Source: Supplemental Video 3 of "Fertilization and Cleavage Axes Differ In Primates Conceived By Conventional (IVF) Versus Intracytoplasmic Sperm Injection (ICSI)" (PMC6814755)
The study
The authors use multi-plane time-lapse microscopy and fixed, immunostained zygotes of macaques and baboons to compare conventional in vitro fertilization (IVF) with intracytoplasmic sperm injection (ICSI), from the sperm in the egg through the first cleavage.

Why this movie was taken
It is the ICSI example, to be set beside the IVF recordings. A rhesus monkey oocyte was injected with one immobilized sperm. Imaging is label-free Hoffman modulation contrast (20x), with no fluorescent marker. Split screen: left, "female events"; right, "male events"; these are apparently two focal planes of the same zygote. Printed labels: 1st Pb (first polar body, white arrow), sperm head and MPn (male pronucleus, blue), FPn (female pronucleus, pink). The recording starts 3 h after injection. For pronuclear stages, z-series (5 µm) were taken every 5-15 min; the file has 17 frames, and their exact spacing is not known. No clock or scale bar is visible in the first and last frames.

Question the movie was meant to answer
After ICSI, how do the sperm head and the two pronuclei behave over time, and where do they lie relative to each other and to the egg cortex?

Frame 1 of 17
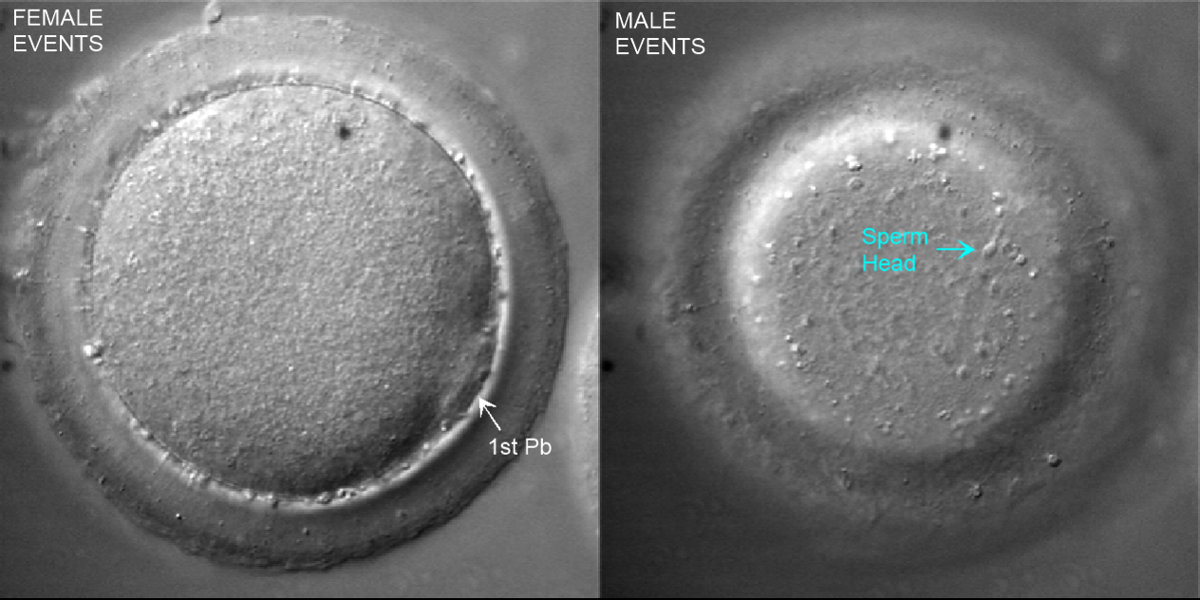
This is a rhesus oocyte 3 h after one immobilized sperm was injected into it, and it has not yet visibly built either pronucleus. The egg sits inside its zona pellucida, and the labelled first polar body lies in the thin perivitelline space, so meiosis I was already complete. The ooplasm is evenly granular in the female plane, with no nucleus and no identifiable second polar body, though one could lie out of focus. Meiotic stage and activation therefore can't be judged here.

The sperm head is still a small, compact body, with what may be a bit of tail beside it. It lies in a plane where the egg's outline is narrower and blurred, which suggests a site toward one cap of the egg, near the cortex, rather than its centre.

Normally, sperm PLCζ triggers calcium oscillations that release the egg from metaphase II. The egg expels a second polar body, replaces sperm protamines with histones, and builds two pronuclei. In most primates the sperm centriole organizes a microtubule aster that helps unite them. ICSI skips zona penetration and membrane fusion, carrying in the acrosome and perinuclear theca, which in other ICSI work can delay decondensation of the head. The movie tests when and where the pronuclei form and meet.

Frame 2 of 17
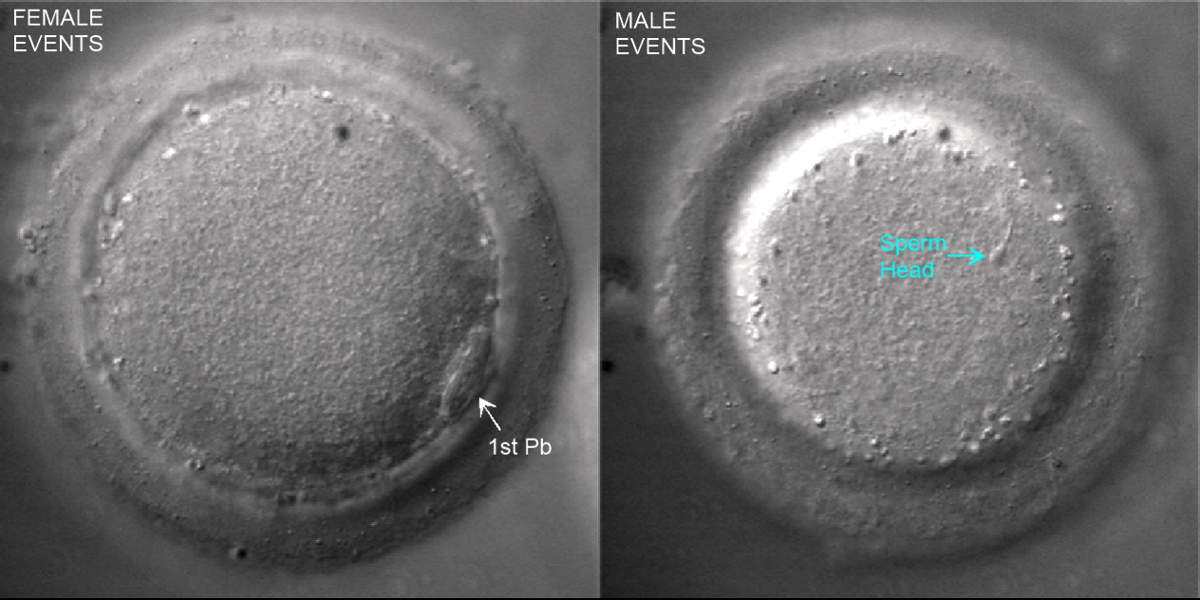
The sperm nucleus is still condensed, and neither parental genome has formed a visible pronucleus. The labelled head remains a small body at nearly the same site, so no decondensation or clear migration can be seen yet. A fine, curved filament now runs from it through the surrounding cytoplasm. This is probably the tail, which strengthens the earlier tentative reading. ICSI delivers the whole sperm, so the neck, where the centriole sits, probably remains close to the head. Any aster it organizes would be invisible without a microtubule label.

On the female side, the first polar body appears as a flattened lens pressed between the egg surface and the zona. Both views have been refocused, so its clearer outline is not a sign of new extrusion. No second polar body can be identified, and the ooplasm stays evenly granular. The egg may still be completing meiosis II, or the sperm head may be slow to shed its coverings; these images can't separate the two.

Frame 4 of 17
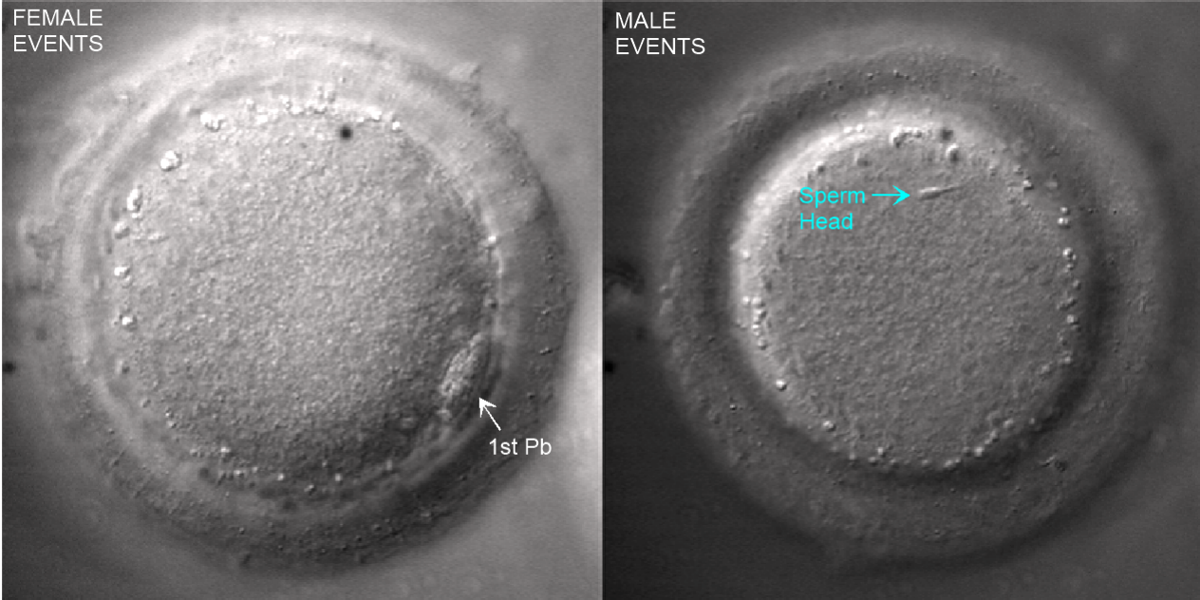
The sperm head has travelled through the ooplasm, by roughly a quarter of the egg's diameter in projection, and most of that came in the later step. It ran around the egg cap away from the polar body's side, staying about as far from the egg's midline axis, so it isn't heading inward. The first polar body and the zona hold their places, so the egg isn't drifting. The bright granules along the egg surface also stay put, but they are several times larger than cortical granules (0.2-0.6 µm, PMC3228701) and are probably perivitelline granules, so they can't exclude the egg turning slightly inside its zona.

The head leads and the filament trails from its rear, further supporting the tail reading. The sperm was immobilized, so swimming is unlikely. The authors describe it as gliding along the cortex. Cytoplasmic or cortical flow after activation may carry it, but the ooplasm's texture changes too much between frames to show any flow; motor-driven transport or pushing by a small aster is also possible.

The head still looks slim and compact. Its narrower profile could be a flattened head turned edge-on, so sperm chromatin shows no clear decondensation. No pronucleus has appeared.

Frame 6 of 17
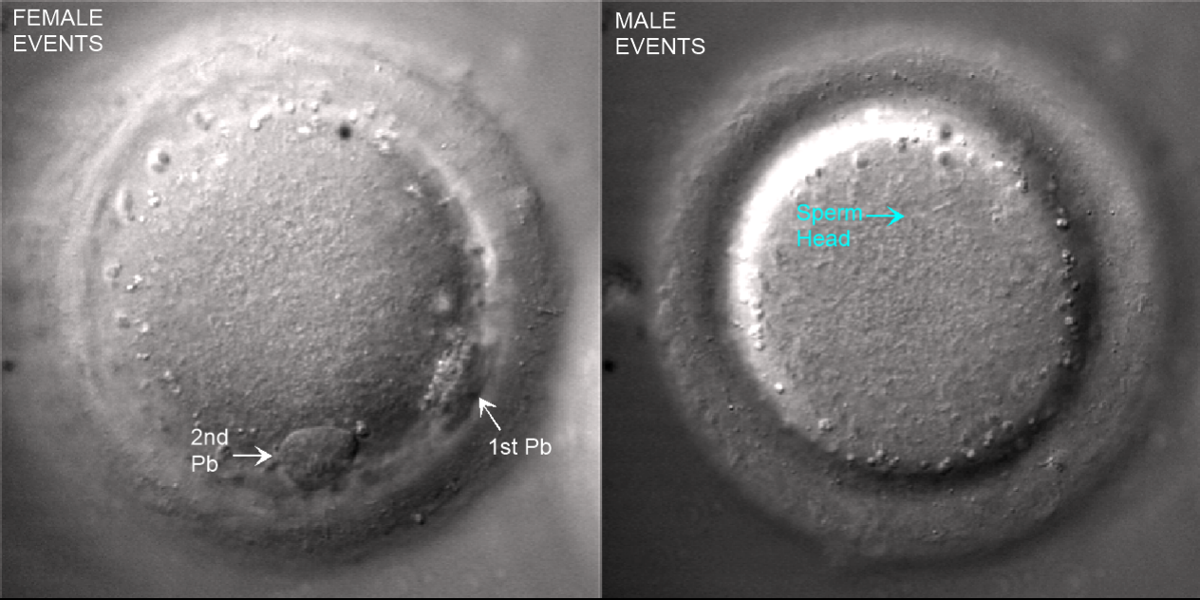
The egg has now finished meiosis II, direct evidence that it was activated. Between the last two frames a second polar body appeared as a rounded body between the ooplasm and zona; the authors place this by 5 h after injection. Sperm-triggered calcium signals probably led to cyclin B and securin destruction, anaphase II, and pinching off of one chromatid set by an actomyosin ring; the injection itself could also have contributed. The second polar body lies about 50° around the cortex from the first, in projection, so the first marked the meiotic spindle's site only loosely. In human oocytes, too, the spindle often lies at an angle from the first polar body (PMC11645447).

The sperm head shifted outward toward the cortex, then back inward by about a tenth of the egg's diameter, so its travel isn't steadily directed. That fits being carried by flow, perhaps including flows driven by polar body extrusion, better than steady motor transport, though no flow can be read in the ooplasm itself. Only a faint trace remains at its label: the chromatin may be starting to decondense, or the head may have tilted or left focus. Neither pronucleus is visible.

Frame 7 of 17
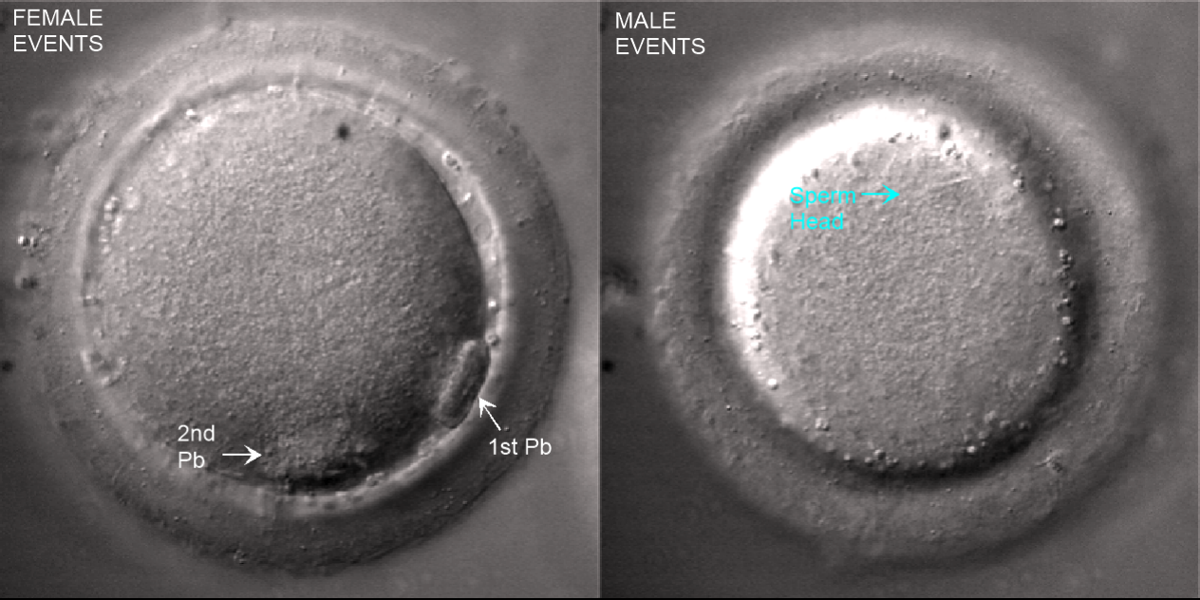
The egg surface has drawn away from the zona on the side between the first polar body and the sperm's region, flattening the cortex there while the egg is between leaving meiosis II and building nuclei. The perivitelline gap at that site is now about 7% of the egg's diameter, against 3% at the start of the recording; the planes in between don't show when it began. Cortical contraction linked to polar body extrusion, or local volume loss, could cause it, and no pronucleus is present to pull on the surface.

The sperm is still being moved within the peripheral ooplasm. The straight tail and the labelled head site moved together toward the cortex, by about a twentieth of the egg's diameter, while the granules along the egg surface barely moved. The tail therefore probably remains attached. This outward step reverses the last inward one, so there is still no directed migration toward the maternal chromatin.

The tail shows clearly, yet no compact, sharp-edged head stands out at its end. Early decondensation is possible, with egg glutathione loosening protamine disulfides, but a tilted head would look the same. Neither pronucleus has formed. The second polar body keeps its site but is blurred, most likely by refocusing, so resorption need not be invoked.

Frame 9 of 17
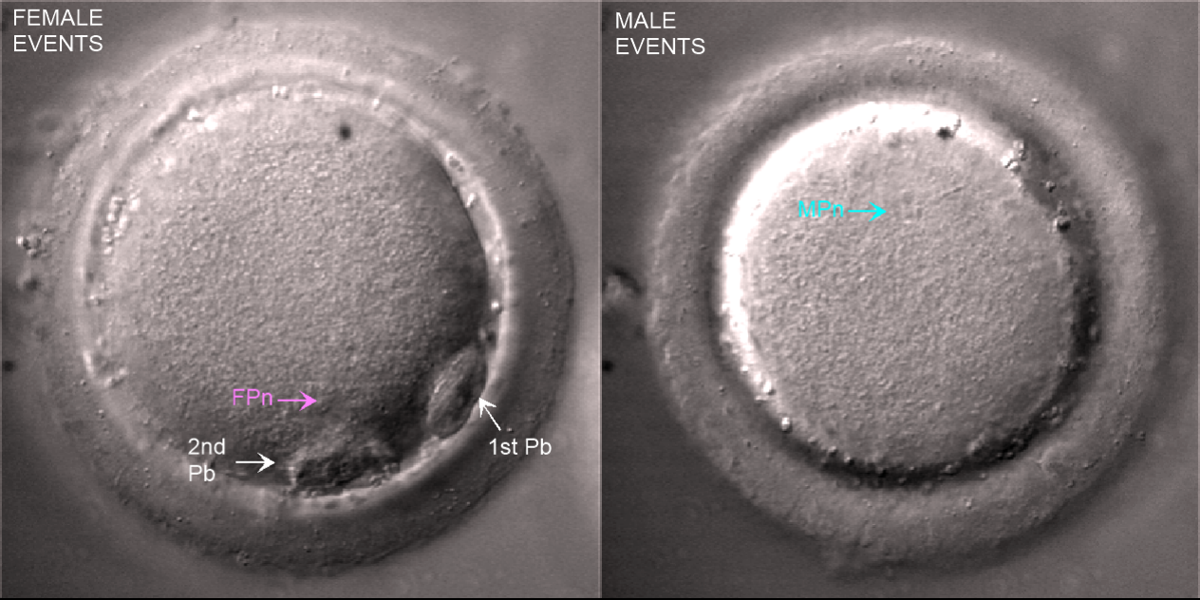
The zygote is now building both nuclei, far apart, each where its chromatin already lay. The female pronucleus is marked first, just inside the cortex beneath the second polar body, as expected for the chromatid set kept after meiosis II; it then barely moves. The male one is marked a frame later at the sperm's site, roughly half an egg diameter away in projection. Both are faint, without clear envelopes or nucleoli, so these identifications lean on the labels, and the short lag may reflect visibility.

Falling cyclin B–CDK1 and MAPK activity probably lets envelopes form around both sets; the sperm's must also exchange protamines for histones. The label and tail have shifted slightly inward, again reversing direction, so this is not yet clear migration. The tail persists nearby, with a wider gap from the label, perhaps because chromatin is swelling between them, though label placement could do the same.

The second polar body is sharp again, supporting refocusing over resorption.

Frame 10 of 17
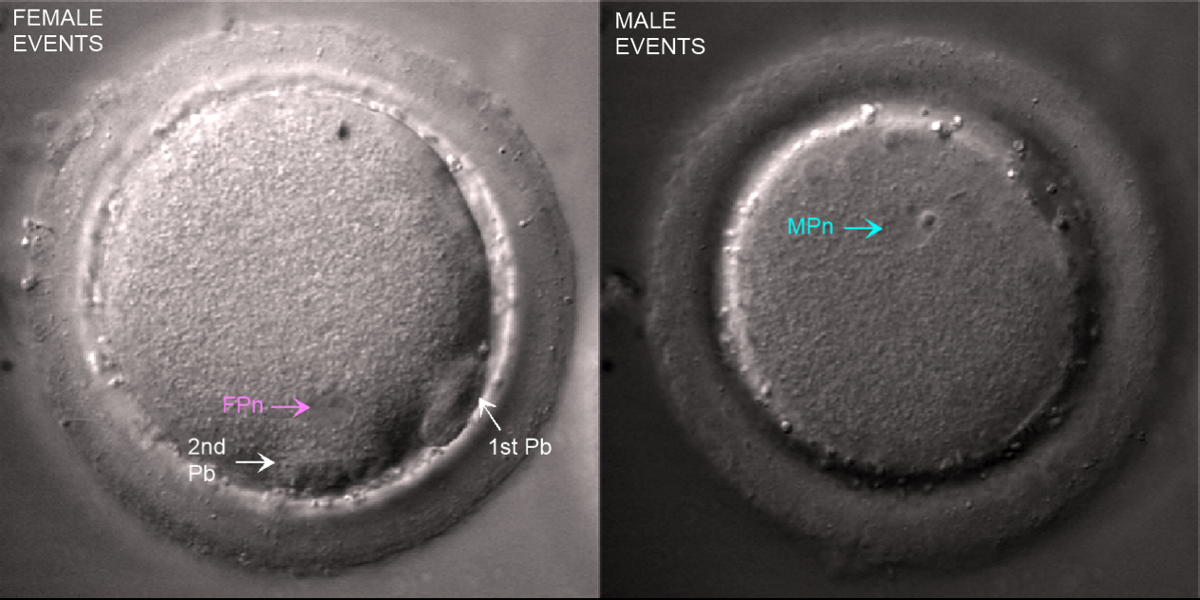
The male pronucleus now has a visible outline, so the sperm chromatin has very probably decondensed and an envelope is assembling around it. Where the last frame gave only a vague patch, a curved border now partly encloses a smoother zone, roughly an eighth of the egg's diameter wide. A small, sharply rounded body sits inside it on the tail side, and a second, blurred one lies beside it, slightly out of focus. Two such bodies suggest nucleolus precursors, although a sperm head remnant, such as acrosome or theca carried in by ICSI, or a small vacuole could still account for either.

The short, straight tail segment has barely moved and remains on the cortical side of the pronucleus, while the label has shifted inward. The widening gap supports chromatin swelling better than migration of the whole sperm complex, though refocusing may contribute to the sharper outline.

The female pronucleus also shows a faint rounded outline beneath the second polar body, about as wide as the male's, with no clear inward movement. The pronuclei are still far apart, so their approach has not visibly begun. The flattened egg surface near the male persists, now clearly visible in its plane too.

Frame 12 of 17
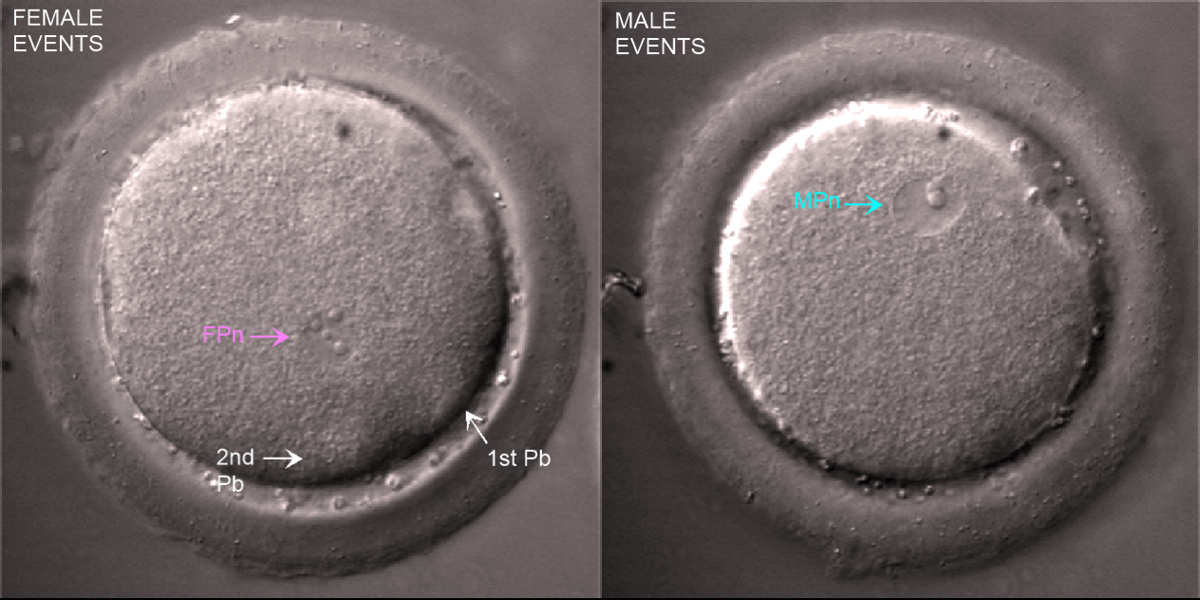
The female pronucleus has begun migrating inward while the male one moves little in projection, so their approach is asymmetric. The female's round border sharpens beneath the second polar body, then the pronucleus moves towards the egg's centre by roughly a sixth of the egg's diameter, mostly in the later step. The projected gap between the two shrinks from about half to a third of that diameter. The zona stays in place, so this isn't whole-egg drift. In human and cattle zygotes, dynein on the female pronucleus pulls it along sperm-aster microtubules, which probably happens here too, and the authors assign the migration in their IVF zygotes to sperm astral microtubules; cytoplasmic flow could contribute.

The male pronucleus has widened to about a sixth of the egg's diameter, probably by importing nuclear proteins and membrane, and shifts outward by only about a twentieth. Its border is now nearly complete. Both of its round bodies are in focus, first just apart, then overlapping in projection. They lie well inside the border, which favours nucleolus precursors over a sperm remnant. Several also cluster in the female. The tail is no longer visible, possibly just out of focus.

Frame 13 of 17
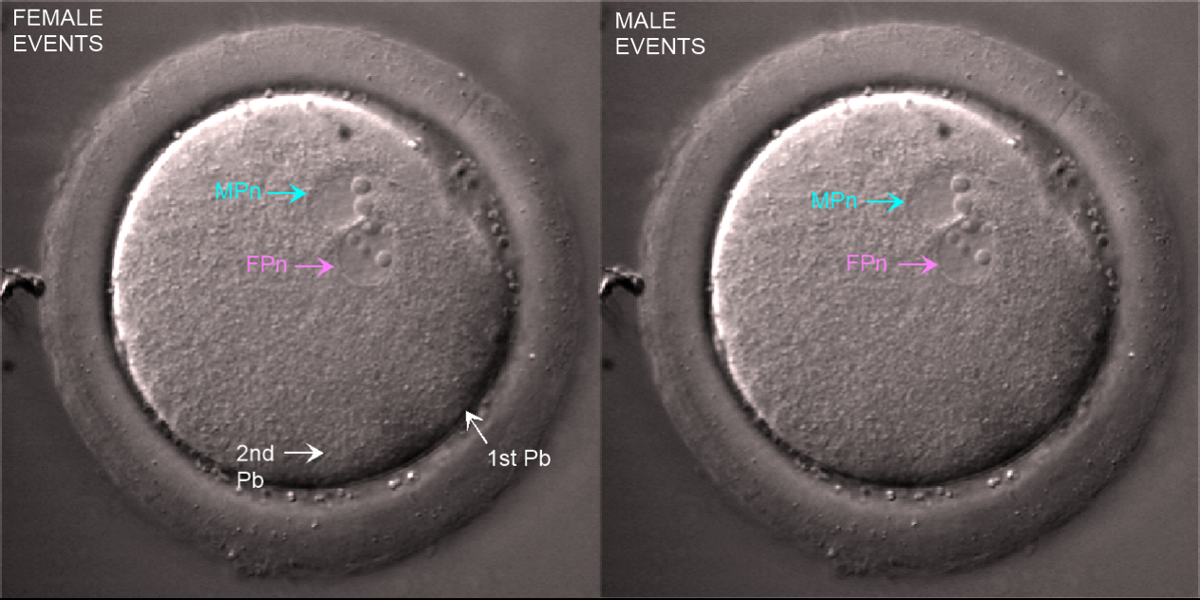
The female pronucleus has completed its journey and now lies against the male one. It moved about a fifth of the egg's diameter in this step, while the male shifted only slightly in projection. Both are now visible in the same views, so they also share nearly the same depth. The egg's outline is at its full width there, wider than in the planes where the male was seen before, so the male may have moved toward mid-depth too. They meet off-centre, on the sperm's side of the egg. The female's course toward the male, rather than simply to the cell's middle, strengthens the case for dynein pulling along sperm-aster microtubules, although no microtubules are visible and the ooplasm's texture doesn't reveal whether it also flows.

Apposition is not fusion: curved borders still meet between them, and in mammals the two genomes normally stay in separate envelopes until mitosis. Several probable nucleolus precursors persist in each pronucleus. Some lie close to the contact zone, but others do not, so alignment along it is not yet clear. The line joining the two pronuclei runs obliquely to the egg's radius, and the flattened surface still lies about a seventh of the egg's diameter away. Bringing the pronuclei together probably prepares both chromosome sets for the first spindle.

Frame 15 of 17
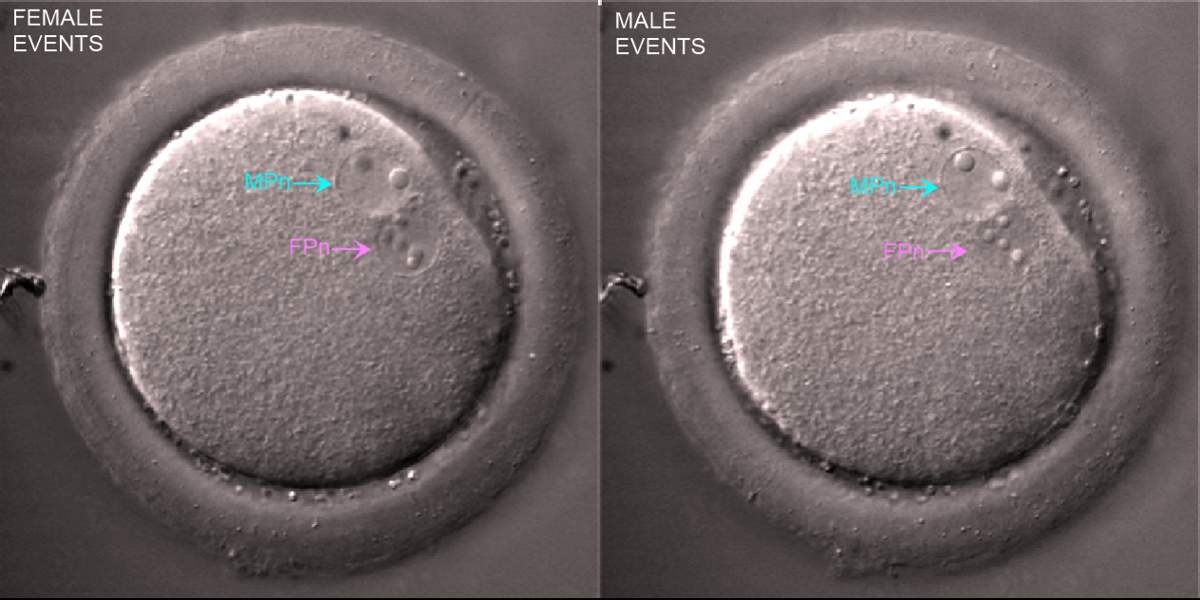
The joined pronuclei are moving together toward the nearby cortex instead of the egg's centre, and they remain separate nuclei. Both shift outward by 9 to 10% of the egg's diameter, closing most of the gap to a surface that was already flattened: the male's edge is now about 4% of the egg's diameter from it and the female's about 7%. The zona stays in place, so the egg hasn't drifted. Growing aster microtubules often centre pronuclei in other zygotes, so here that balance may be weak or lopsided, perhaps through cortical dynein or actin pulling. A cortical position isn't peculiar to injection, since joined pronuclei also lie beside the cortex in this study's IVF recordings.

The flattened surface hasn't clearly deepened while the pair approached, and in one view it keeps the same outline. It was flat before the pair arrived, so the pronuclei need not be pulling it inward; they may simply be moving toward it.

The pair also turns, so that the line joining them lies closer to parallel with the surface. The male's two probable nucleolus precursors, touching earlier, now sit well apart. Several of the female's lie toward the male, but the male's do not line up at the contact. Visible pronuclear borders show that envelope breakdown has not begun.

